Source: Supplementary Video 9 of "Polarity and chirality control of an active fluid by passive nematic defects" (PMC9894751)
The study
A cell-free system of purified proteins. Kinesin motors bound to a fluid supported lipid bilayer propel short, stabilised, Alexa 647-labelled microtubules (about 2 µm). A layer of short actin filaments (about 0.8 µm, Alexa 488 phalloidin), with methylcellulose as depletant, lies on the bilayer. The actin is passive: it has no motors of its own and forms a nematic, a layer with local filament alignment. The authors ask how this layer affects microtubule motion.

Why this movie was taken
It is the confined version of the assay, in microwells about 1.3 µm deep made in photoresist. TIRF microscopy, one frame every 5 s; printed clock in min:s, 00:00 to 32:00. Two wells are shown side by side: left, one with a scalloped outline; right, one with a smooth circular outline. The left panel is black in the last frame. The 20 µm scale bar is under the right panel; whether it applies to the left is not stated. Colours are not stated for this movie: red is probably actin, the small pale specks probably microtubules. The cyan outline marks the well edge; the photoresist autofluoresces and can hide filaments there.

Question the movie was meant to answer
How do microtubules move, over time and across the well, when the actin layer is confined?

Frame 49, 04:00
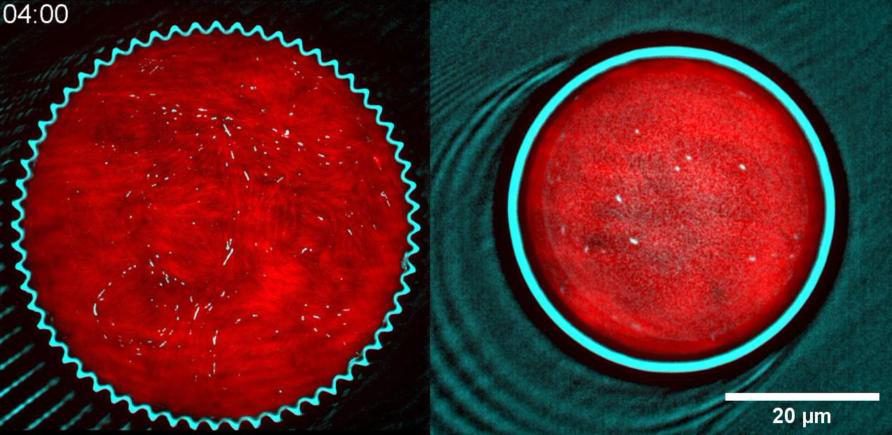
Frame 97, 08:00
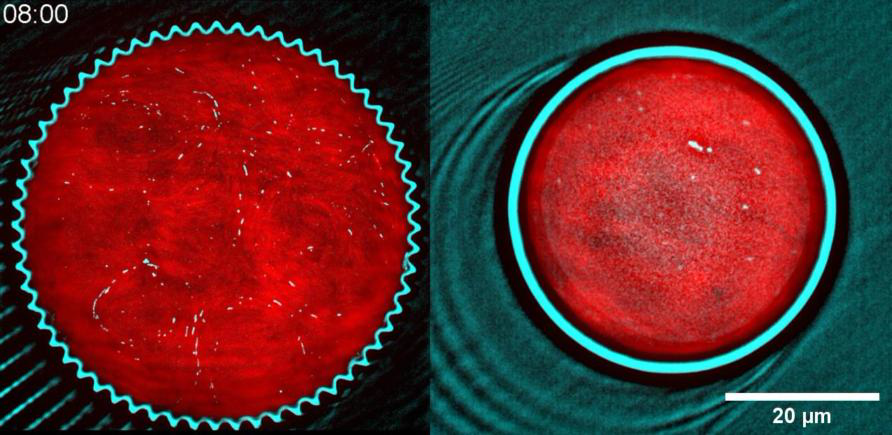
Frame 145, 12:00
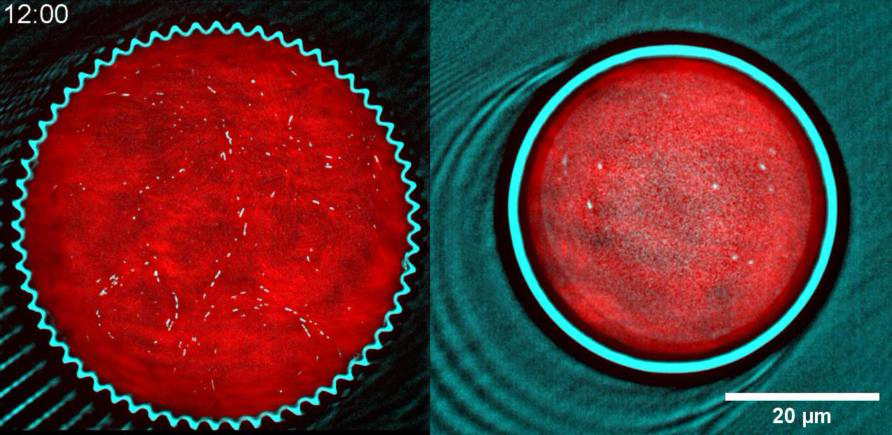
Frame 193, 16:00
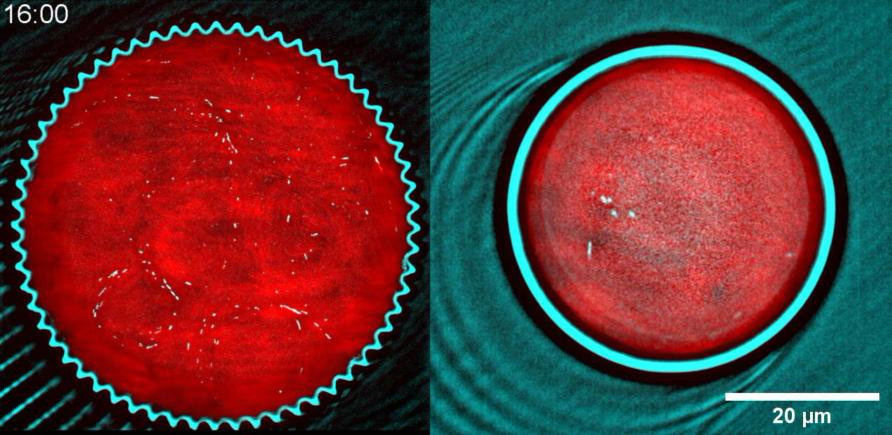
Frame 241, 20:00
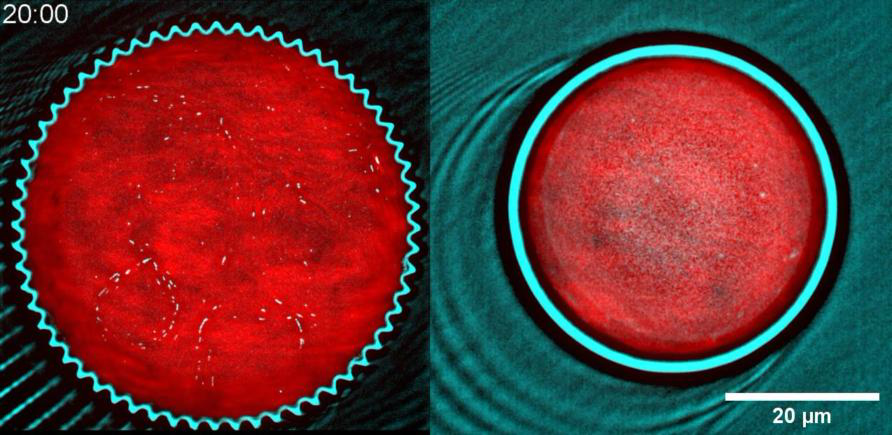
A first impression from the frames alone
The motor-free actin layer redistributes slowly between the microtubule routes. Seen: actin signal is brightest in a patch low and right of centre at about 02:40–06:20, which is weaker by about 08:00. From about 12:45–13:40 a bright crescent stands left of centre, bordered by the loop's inner limb, and it is still clear at 20:00–21:00 before blurring by 24:00–25:30. From about 16:00 a dimmer zone spreads right of centre, where a microtubule had circled on a tight ring. The earlier notes treat the sheet as continuous and do not follow this change. Inference: traffic may drag or compact actin into regions the routes enclose and thin it in swirls, making the guide slowly deformable. Drifting illumination, focus or display scaling could mimic this.

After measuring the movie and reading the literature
Actin guide layer slowly shifts over minutes
In one microwell, the actin sheet that guides moving microtubules slowly dims in one place and fades and returns in another over about 10 minutes, and the tests that could be run do not show that microtubule traffic causes it.

First, what is missing: no ATP-free or microtubule-free assembled layer, no raw intensities and no height or polarisation control could be examined, so the cause is untested.

The actin layer is meant to be a fixed guide; the Methods say it did not change visibly once formed. The first reader saw it redrawn in one well and suspected traffic.

The change is seen, at three chosen sites in one well. A zone right of centre falls from 1.05 to 0.84 of the well mean, mostly after 13 min. A crescent left of centre starts at 1.18, fades to 1.04 and returns to about 1.24. The low-right patch does not fade by 8 min as described; its right part is still 1.36. Late changes of +0.17 and -0.18 far exceed frame noise (sd 0.005), the rim is fixed, and green background does not follow. Most of the pattern stays: correlation with the start is 0.77 at 25 min.

Traffic as the cause is not supported, but the counts are mixed. None of 5 flux comparisons for the late change, and none of 3 same-time ones, beats the rotation null. The crescent brightens with no detected microtubule within 25 px from 3.3 to 18.3 min. Of two loop interiors, one gained signal while enclosed (0.93 to 1.07) and one lost it (1.07 to 0.95). The dim zone darkens during its swirl traffic and stays dark after traffic nearly stops, yet equal traffic at 3-5 min did nothing. Further trends favour a link: in one window change is twice as large where routes reorient, and Video 2 changes somewhat more on busy routes, within the null. Actin drift along microtubules was positive at first, marginal after masking, and absent in Video 2. A weak drag remains possible.

Only Video 2 is a fair repeat. It shows local change, but much of it is quick, and its pattern is still correlated at 0.91 after 12 min. Videos 1 and 6 may still be assembling, Video 8 is short, Video 7 a small field. The right well changes less.

I infer slow passive rearrangement (about 50%), with height or layering change next (about 20%). The paper, the nearest known work I opened, reports transient deformation with recovery and stream alignment of dilute actin. What remains new is a 15-20% local brightness change over about 10 minutes in one well. Supplementary Figs 8-15 were not viewed.

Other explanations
1. Microtubules drag or compact actin (first reader), about 17%. For: dim zone; lower-left loop interior; reorientation and Video 2 trends above; first drift estimate along routes 0.43 +/- 0.11 px/100 s. The dim zone stayed at 0.84 after traffic nearly stopped (0, 4, 0 detections), which fits lasting loss but not recovery. Against: 1 of 2 loop interiors tested goes the wrong way; crescent; flux nulls; the dim zone had 39 detections at 3.3-5 min, as many as at 13.3-15 min, with no dimming; drift with moving pixels masked was 0.17 +/- 0.09, just above the largest of 16 rotation nulls (0.16), and Video 2 gave 0.045 +/- 0.04 and -0.08 +/- 0.045. A weak drag is not excluded.
2. Layer height, layering or continued sedimentation seen by TIRF, about 20%. For: signal is depth-sensitive; filaments escape in the third dimension at low methylcellulose. Against: nominal 0.25% is in the stable range. Untested here.
3. Orientation-dependent brightness, about 8%. For: Video 7 signal is halved at some angles, Video 2 varies about 6%. Against: almost none in Video 1; main-movie r only -0.19 to 0.12, but with an unreliable director, so weak evidence.
4. Illumination, focus or display, about 5%: rim fixed, green background unrelated, opposite local changes; not excluded without raw data.

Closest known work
PMC9894751 (source, opened): same system; microtubules deform the nematic transiently, with recovery, and streams align very dilute actin. Left as new: in one well at what appear to be standard conditions, local actin brightness changes by 15-20% over about 10 min and, at the dim zone, does not recover by 25 min.
PMC13367829 (opened, passages): density-order coupling lets nematic defects seed isotropic droplets in a passive chromonic mixture. Same: density tied to nematic order. Differs: molecular system, phase separation, no moving filaments.
PMC10416814 and PMC12272537 (not opened; search abstracts only): kinesin restructures or de-mixes actin-microtubule composites, 3D and different geometry.
PMC12685303 (not opened; abstract only): theory of dense nematic structures in active actin gels; this actin has no motors.

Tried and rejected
- Actin director from frame residuals: residual power is strongly directional at high spatial frequency, so it is unreliable; microtubule orientation was used instead.
- Lagged flux correlation: largest r 0.073, at lag 1, no null computed. No traffic effect of known size was available as a positive control, so the flux nulls are limited.
- Drag along routes: positive at first, at the edge of the null after masking; the estimator recovered an added shift (1.47, 0.98 for 1.5, 1). A heavier version returned nothing.
- My earlier statement that unconfined layers show comparable slow drift was too wide: Video 2's 5-min sd of 0.066 includes 0.047 already at 1 min, whereas the left well grows from 0.019 to 0.043. Late Video 1 gave 0.042 at 4 min, late Video 6 0.040 at 5 min, both possibly assembling.
- My earlier statement that Video 7 has little change was wrong.

